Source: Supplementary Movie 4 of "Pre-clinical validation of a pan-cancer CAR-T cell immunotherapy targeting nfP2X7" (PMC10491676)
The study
The authors engineer human T cells to carry a chimeric antigen receptor (CAR) against nfP2X7, a non-functional form of the ATP-gated channel P2X7 reported on cancer cells. They test these cells on cancer cell lines in culture and on human tumours grown in mice.

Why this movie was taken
It is the control for a matching movie with CAR-T cells. MDA-MB-231 human breast cancer cells (the methods name the GFP-expressing LM2 derivative) were left to settle and spread overnight. Human CD3+ T cells without the CAR (untransduced) were then added, about one per cancer cell. The T cells were pre-loaded with Fluo-4 AM (green, brighter when calcium rises). Propidium iodide (red, enters cells whose membrane is damaged) was added at the same time. The green and red signals appear over a grey transmitted-light image, in a single panel. Confocal microscope, 40x objective, one image every 10 s for at least 3 h; how much of that this clip covers is not stated. No clock or scale bar is visible in the frames supplied.

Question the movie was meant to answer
How do T cells without the CAR behave around the cancer cells, and does any cell take up the red dye?

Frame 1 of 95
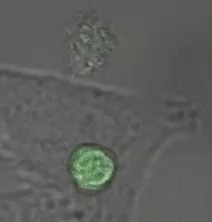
An untransduced human T cell sits within the outline of a well-spread MDA-MB-231 cancer cell, most likely on top of it, though one plane cannot settle the depth. T cells normally crawl over other cells, probing with their native receptor. If it recognises peptide–MHC, calcium rises within seconds to minutes, crawling stops, and a killer T cell can release perforin and granzymes at the contact. Lacking the CAR, this cell cannot recognise nfP2X7, so the control asks whether contact alone, or mismatch between donor and tumour MHC, provokes signalling or killing.

For now the T cell is rounded, with no clear leading edge or trailing uropod, so it shows no sign of crawling. It retains Fluo-4, which implies an intact membrane and working esterases; one frame of a single-wavelength dye cannot say whether calcium is resting or raised. The cancer cell lies flat, with a smooth, extended margin and dark granules, probably vesicles or lipid droplets, and neither cell shows propidium iodide, so both membranes appear sealed. Its expected GFP is not evident at this display setting. The ragged granular body beyond its margin carries neither signal clearly; it may be a dying cell or debris, and its identity remains open.

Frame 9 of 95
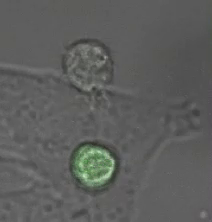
The granular cell beside the cancer cell is alive and motile, so my earlier suggestion of a dying cell or debris now looks wrong. It is probably a second T cell, similar in size to the first, with little Fluo-4 loaded or retained. It first pushes a narrow process to the cancer cell's margin, holds there as a thicker stalk, then rounds up. By the end its body has moved across to overlap the margin, with branched protrusions spreading ahead over the cancer cell.

This order suggests that actin polymerisation extends the process, adhesion anchors it (perhaps LFA-1 on ICAM-1), and myosin contraction brings the body after it. None of this requires a CAR; T cells routinely probe surfaces this way. Its Fluo-4 is faint and flickers: it is almost absent as the narrow process forms, brighter while the stalk touches the cancer cell, then weaker again. A short calcium pulse at first touch would do this, but so would a change in depth.

The bright T cell stays round and nearly in place, without a clear sustained Fluo-4 rise. No cell takes up propidium iodide, and the cancer cell remains spread, so contact has not caused visible damage.

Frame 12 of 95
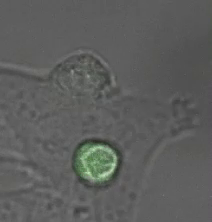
The second T cell has gone from probing to spreading against the cancer cell. It first draws in its branched protrusions and narrows, then flattens into a broad dome at the margin, as expected if new actin-driven protrusion and adhesion widen the contact while the cortex softens. The cancer cell's edge now seems to run on around the dome's outer side. Probably the T cell is wedging beneath the lifted margin, or the cancer membrane is draping over it; a thin T-cell lamella could look the same. T cells are known to squeeze under or between adherent cells, and this needs no CAR.

Spreading can also begin a killing synapse. The second T cell's Fluo-4 brightens about threefold while it is narrow, then falls back as it flattens. That is a pulse rather than a sustained calcium rise, and the thicker, narrower shape could produce part of it. The bright T cell remains round, with no sustained rise, and its clearer inner ring probably outlines the nucleus. The cancer cell reshapes its ruffled tip, so it is still active, and no cell takes up propidium iodide.

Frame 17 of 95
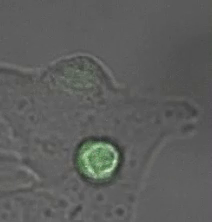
The second T cell is working further into its contact with the cancer cell. Its dome lowers and its body shifts inward, while short processes appear and withdraw along its inner side and the far end of the contact. This suggests actin-driven probing between two adhering surfaces. The bright margin now runs more smoothly over the T cell and rejoins the cancer cell's edge beyond it. That favours the T cell slipping under the cancer cell's edge, although a thin T-cell lamella is still possible without depth information.

Its weak Fluo-4 becomes slightly easier to see but comes and goes, so flattening or focus could explain it as well as calcium.

The cancer cell turns its ruffled tip into a smoother, extended, two-lobed protrusion, so its own actin machinery still works beside the T cell. The bright T cell stays round with no sustained Fluo-4 rise, and no cell takes up propidium iodide: close contact continues without detectable membrane damage.

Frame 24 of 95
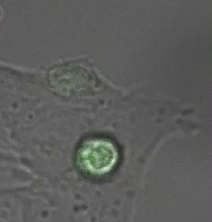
The second T cell keeps repositioning at the cancer cell's edge rather than settling into a fixed synapse. Its dome collapses, its body stretches along the margin, and it then draws back into a compact oval with a distinct inner outline. This is probably actin-driven extension followed by myosin contraction, though repeated images obscure the tempo. A ragged fold now lies outside that oval, supporting a separate overlying cancer-cell edge, although a T-cell lamella is still possible. Its Fluo-4 looks stronger only while it is stretched, so a brief calcium rise cannot be told from a change in shape or depth.

The bright T cell stays round, but its Fluo-4 dims by about a sixth while its inner ring becomes patchier. Falling calcium could do this, as could dye loss, bleaching or a shift in focus. It is the opposite of what recognition of the cancer cell would be expected to produce. The cancer cell's two-lobed protrusion loses its crisp border, probably as it thins and remodels.

A rounded propidium iodide-positive object appears briefly at the field edge, then its signal is gone from view. It is probably a drifting dead cell or fragment; its origin is unknown. Neither T cell nor the contacted cancer cell takes up the dye.

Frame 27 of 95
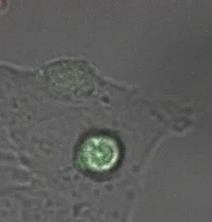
The bright T cell shows its first small break in symmetry: a low Fluo-4-filled bulge forms on one flank, away from the second T cell, and persists while the body stays round and nearly in place. Local actin protrusion, an early uropod or a small bleb could each produce it. Because the bulge contains cytoplasmic dye and the cell takes up no propidium iodide, its membrane still appears sealed. A central spot stands out, yet the cell's total Fluo-4 keeps falling, by roughly a tenth, so the spot more likely reflects focus or organelle position than calcium signalling.

The second T cell relaxes from its compact oval and loses its crisp inner outline, with short processes or folds along its inner side. A smooth margin again arches over it, favouring continued repositioning beneath the cancer cell's edge, though depth remains unresolved. The cancer cell refolds its outer tip and excludes the dye.

The propidium iodide-positive object is visible again, but it has slid along the field edge and is now nearly out of view. It is therefore drifting loose rather than attached to this cancer cell.

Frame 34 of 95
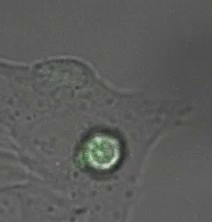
The bright T cell is turning its small bulge into a lasting asymmetry. The bulge persists on the same flank and becomes a more distinct Fluo-4-filled lobe beside the compact, ringed body. An actin-supported protrusion or early uropod would persist like this. Blebs usually retract within one to two minutes [PMC4632591], but the time between these images is unknown, so persistence alone does not exclude one. The cell has barely moved, so polarisation has not become crawling. Its Fluo-4 dims by a further sixth, so the change of shape comes without a detectable calcium rise.

The second T cell withdraws the processes along its inner side and settles into a smoother oval under a continuous arched margin, further supporting a position beneath the cancer cell's edge. Its Fluo-4 dips and then partly returns, giving no sign of sustained calcium signalling, though focus may contribute.

The cancer cell unfolds its looped tip into thin, finger-like processes that then become faint, probably by thinning or retracting. A tiny propidium iodide-positive speck appears near the bright T cell and stays put. It is too small to be a stained nucleus, so it is probably debris; no cell shows dye entry.

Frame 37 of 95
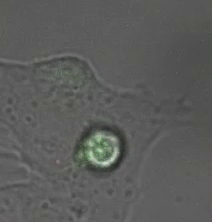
The bright T cell keeps its polarised shape and now seems to anchor or probe from it. The Fluo-4-filled lobe stays on the same flank, and by the end a thin, faint strand runs from its base across the cancer cell. This could be a filopodium or, if the lobe is a uropod, a membrane tether; a fold in the cancer cell's surface would look similar. The body hardly moves and its Fluo-4 shows no clear rise, so there is still no sign of crawling or calcium signalling.

The second T cell loses its crisp oval inner border and becomes a lower, lopsided wedge, while the margin over it stays smooth and unbroken. It is probably spreading again beneath the cancer cell's edge. The cancer cell shows fine processes at its tip again and its granules shift, so it remains active. The propidium iodide-positive speck stays put, and no cell takes up the dye.

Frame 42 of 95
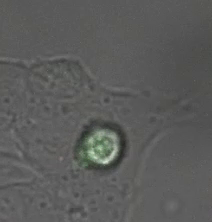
The second T cell spreads thinner against the cancer cell, probably by extending actin-driven lamella while its cortex relaxes. Its dark, lopsided wedge becomes a broad, pale, finely wrinkled patch and its Fluo-4 almost disappears, which fits a thinner cell or a shift out of focus; nothing suggests a calcium rise. A notch opens where the arched margin meets the cancer cell's edge, and a border runs inward from it. The "unbroken" margin I relied on therefore no longer holds: the arch could be the T cell's own lamella, and a position underneath is less certain.

The bright T cell loses its thin strand, so that contact was short-lived or only a surface fold. Its lobe broadens into the body and the opposite flank stays rounded, giving a blunt teardrop: polarised, but hardly moving and with Fluo-4 now level after its long decline.

The cancer cell's fine tip processes fade while it stays spread. Propidium iodide marks only the small speck near the bright T cell and, briefly, a separate fragment at a distant edge of the field, away from either T cell. Contact still causes no detectable membrane damage.

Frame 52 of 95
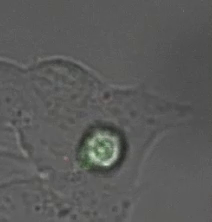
The second T cell keeps flattening into its contact at the cancer cell's edge. Its angular patch loses its inner border, and the notch and step beside it smooth into one arch that slopes into the cancer cell's margin. Renewed actin-driven spreading by the T cell's lamella or a cancer-cell edge sealing over it would look alike, so depth stays unresolved. Its Fluo-4 remains too faint to report calcium.

The bright T cell regains a thin strand at the base of its lobe, running over the cancer cell toward a fold that is itself being reshaped. A strand recurring at the same site favours a tether or filopodium, though a fold in the cancer cell's surface remains possible. The body barely moves, with no clear Fluo-4 rise: polarised and perhaps anchored, but not crawling.

A faint red tint appears around a cancer-cell granule near the second T cell's contact. It is weak, late and not nuclear, so it is not evidence of membrane rupture. The propidium iodide-positive speck persists, and the cancer cell stays spread.

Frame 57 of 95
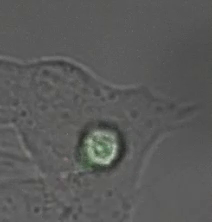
The bright T cell's attachment at the base of its lobe is becoming more definite. The thin strand there thickens into a short, sharp-edged process running out over the cancer cell, while the body barely moves. A third appearance at the same site makes a retraction fibre, tether or filopodium more likely than a chance surface fold. Fluo-4 fills the lobe without a whole-cell rise, so adhesion seems to proceed without detectable calcium signalling.

The second T cell has flattened so far that its outline is nearly lost, and its Fluo-4 no longer stands out from background, so only its shape now identifies it. The notch beside it becomes a shallow dip, and dark granules like the cancer cell's now lie under the arch. Cancer-cell cytoplasm overlapping a thin T cell would fit, but these could be the T cell's own organelles.

The tint at the cancer-cell granule disappears. A more intense propidium iodide patch, brighter than the small speck, lies over the cancer cell for a single image and is gone in the next. Dye bound to nucleic acid inside a ruptured cell would persist, so this was probably stained debris drifting past. The cancer cell stays spread, its granules still moving.

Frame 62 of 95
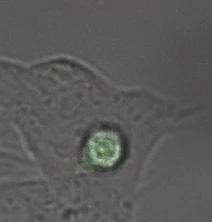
The second T cell appears to be gathering itself up again. The notch at one end of its arch deepens, the arch becomes a steeper dome, and a dark inner border with coarse granular texture returns beneath it. Myosin-driven contraction of the T cell's cortex would thicken it this way after the earlier spreading, though a ruffling cancer-cell edge could contribute. Repeated spreading and rounding fits reversible probing better than a stable killing synapse.

The bright T cell's Fluo-4 climbs by about a fifth, its first lasting increase. The cell's outline and dark rim hardly change, so a small calcium rise is possible, although a slight shift in depth could still add signal. It stays well below the opening level and lacks the abrupt jump seen in the matching CAR-T movie. The lobe keeps its size and dye while the body shifts slightly away from it.

The process at the lobe's base loses its sharp, bright edge, leaving a thin dark line that seems to continue into linear ridges farther along the cancer cell. This weakens my reading of a T-cell filopodium; a cancer-cell surface fold or fibre is at least as likely. The propidium iodide-positive speck fades from view, and no cell takes up the dye.

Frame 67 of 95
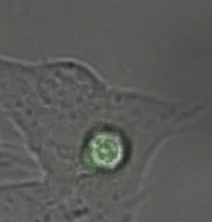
The second T cell continues to contract. Its dome becomes narrower and steeper at the cancer cell's edge, a sharp corner forms where its far end meets the margin, and a rounded cluster of granules gathers beneath it. Myosin-driven cortical tension would compact a T cell this way, although some granules may be the cancer cell's own vesicles. The margin beyond the corner straightens, perhaps because the contracting T cell pulls on it.

The bright T cell keeps its distinct, Fluo-4-filled lobe, and its Fluo-4 holds about a quarter above its recent low without climbing much further. A modest plateau like this could be slightly raised calcium or a small change in depth. The short process at the lobe's base regains a sharp edge, while the linear ridges now end at a crisp cancer-cell fold well short of it. That separation again favours a T-cell filopodium or tether over a continuous surface fold.

A weak, diffuse propidium iodide tint lies between the lobe and the cancer cell's interior, with none on the T cell's opposite side. No nucleus stains strongly and the cancer cell stays spread, so there is still no clear sign of killing.

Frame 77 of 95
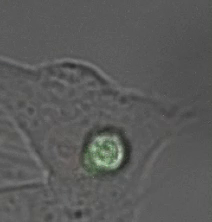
The second T cell is still alternating between relaxing and contracting. Its dome sinks almost level with the cancer cell's edge, then rises again within a few images into a broader arch, with a deep notch at one end and a thicker dark inner border. Pulsing myosin tension in the T cell's cortex could do this, though a ruffling cancer-cell edge remains possible. Either way, it keeps probing rather than settling into a stable synapse.

The bright T cell withdraws or loses its basal process, which shortens stepwise and is gone by the end; a slight focus shift may hide a remnant. The lobe persists, full of Fluo-4, so it does not depend on that attachment. The body stays put, and its Fluo-4 stays on its modest plateau.

A faint oval with a dark central body shows beside the lobe, perhaps the cancer cell's nucleus and nucleolus. The propidium iodide tint slowly strengthens, is strongest between this oval and the T cell, and overlaps part of the oval. It remains far too weak for a nucleus in a fully ruptured cell. The cancer cell stays spread, but that is weak evidence: in the matching CAR-T movie the target stays spread long after the dye has filled it.

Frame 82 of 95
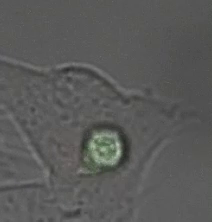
The bright T cell re-forms, or brings back into focus, the process at the base of its lobe. It appears abruptly at the end as a short, sharp-edged spike at the same site, while the body shifts slightly away and the lobe is drawn toward the spike. My reading that the process had been withdrawn or lost is therefore less secure: a persistent adhesion, stretched into a tether as the body pulls back, fits at least as well as a newly grown filopodium. In the same image the cell's Fluo-4 falls by about a sixth, in the lobe as well as the body. Calcium could be dropping, but the simultaneous reappearance of the spike suggests that a shift in depth contributes.

The second T cell's dome sinks a little and slides along the margin toward the cancer cell's tip, its notch and far corner moving together. That suggests slow crawling rather than pulsing in place, although a travelling cancer-cell ruffle could look similar.

The propidium iodide tint beside the lobe becomes slightly more distinct as the presumed nuclear outline fades. It stays weak and diffuse, so dye entry into the cancer cell remains unproven; the cancer cell remains spread.

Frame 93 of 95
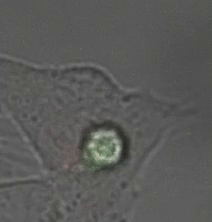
The faint propidium iodide signal beside the bright T cell's lobe now looks real, not just background: it strengthens from image to image and gathers into a small spot near the tip of the basal process, with a weak trail along the T cell's flank. A much fainter tint reaches the presumed cancer-cell nucleus, whose curved outline and dark body remain visible, without staining it strongly.

This is not the pattern of full rupture, in which the nucleus stains intensely. It does not exclude a milder hit: killer T cells can cause subtle dye uptake, and target cells given sub-lethal perforin have shown weak, mainly cytosolic propidium iodide [PMC3171411]. Debris held at the contact or dye taken up by endocytosis would also fit, and a still image series cannot separate these.

The bright T cell keeps its Fluo-4-filled lobe, while the basal spike shortens to a small pale bead, probably by retracting toward the lobe. The cell does not crawl, and its Fluo-4 falls further, so the dye builds up without a matching calcium rise in the T cell.

The second T cell's granular body becomes briefly better outlined beneath the dome, then blends in as the notch fills, consistent with renewed spreading. Nearby, the cancer cell disperses a dark fold into granules and stays spread.

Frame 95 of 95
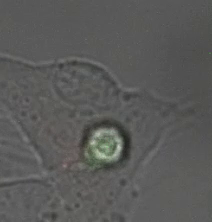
The second T cell ends the clip as a distinct oval body at the cancer cell's edge, so the renewed spreading I inferred in the last note did not last. Within one image its curved inner border sharpens, granular contents show inside, and the margin over it steepens between a deeper notch and a sharp far corner; it then holds this shape. Cortical contraction would round it up this way, but the bright T cell's ring smooths at the same moment, so a focus shift probably contributes. Whether it lies under or over the cancer cell stays unresolved.

The bright T cell keeps its lobe, and the pale bead at its base lengthens into a lens-shaped body, perhaps a swollen tether or small bleb. Its Fluo-4 shows no rise and has ended below half of its opening level. The propidium iodide spot persists at the bead's tip without strong staining of the presumed nucleus.

Over this clip, untransduced T cells adhere and probe without convincing killing: no nucleus stains strongly and the cancer cell stays spread. Slight local membrane damage remains possible.

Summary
T cells survey other cells by adhering and probing with actin-driven protrusions. Killing normally requires receptor recognition, which raises calcium and triggers perforin and granzyme release. Times are given as frames, because the clip's real duration is unstated; many frames repeat, leaving about 54 distinct images.

Two untransduced T cells (the second identified only by size and behaviour) contact one spread MDA-MB-231 cell. The second touches the cancer cell's margin by frame 5 and overlaps it by frame 9, then alternates between flattening (frame 42) and rounding up (frames 24, 67 and 95), consistent with protrusion alternating with myosin contraction. Its faint Fluo-4 flickers (brightest at frames 5, 11 and 20) and is lost in background from about frame 44. Its position above or below the cancer cell stays unresolved.

The bright T cell starts round (frame 1), bulges by frame 25–27, and keeps a Fluo-4-filled lobe to the end while shifting only about 0.4 of its diameter. A process at the lobe's base comes and goes from frame 37. Its Fluo-4 falls by about half by frame 42, rises by about a quarter between frames 57 and 75, and falls by a third after frame 80, never regaining its opening level. Weak propidium iodide signal builds beside the lobe from about frame 61 and forms a spot from frame 84. The cancer cell stays broadly spread.

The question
This movie answers the question partly. T cells without the CAR adhere, change shape and probe, so this clip shows more contact than the authors' description of "almost no tumour cell engagement", but the cancer cell neither rounds up nor detaches (compare frames 1, 42, 67 and 95). Both T cells exclude propidium iodide from their interiors.

The matching CAR-T movie shows what killing looks like. One T cell's Fluo-4 nearly doubles from one image to the next as dye enters the cancer cell at their contact; dye then spreads to the nucleus within about nine frames. That target stays spread for roughly 70 frames before rounding up, so staying spread does not by itself prove an intact membrane. Here the tint on the presumed nucleus is tens of times weaker than that target's staining, and even the brightest late spot is about a sixth of it. Rupture is therefore not shown. Slight dye entry cannot be excluded, because killer T cells can cause subtle dye uptake and sub-lethal perforin can leave only weak, mainly cytosolic staining [PMC3171411]. One cancer cell, one focal plane and an unknown duration cannot establish how often untransduced T cells kill.

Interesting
1. Propidium iodide builds up between the bright T cell's lobe and the presumed nucleus, not on the T cell's opposite side, and condenses into a spot near the tip of the basal process (frames 61–95). This could be trapped nucleic-acid debris, endocytosed dye or a small membrane lesion. I am fairly confident of the signal, but not of its cause. Longer z-stack imaging, with annexin V, a membrane-repair reporter and cancer cells alone, would help.

2. The bright T cell's Fluo-4 falls, partly recovers and falls again. Bleaching or dye loss alone would not give the recovery, and its outline hardly changes as the signal rises (frames 57–75), so a small calcium rise is possible; focus could also contribute. I am confident of the changes in signal and unsure of their cause. A ratiometric dye and z-stacks would separate these.

3. The bright T cell polarises but hardly crawls, whereas activated human T cells on ICAM-1 move several micrometres a minute [PMC3428288]. Its body shifts away from the lobe, so the lobe could be a uropod held by adhesion. I am confident of the shape and unsure of its identity. Labelling actin and CD44 or ERM proteins, and blocking LFA-1, would test this.

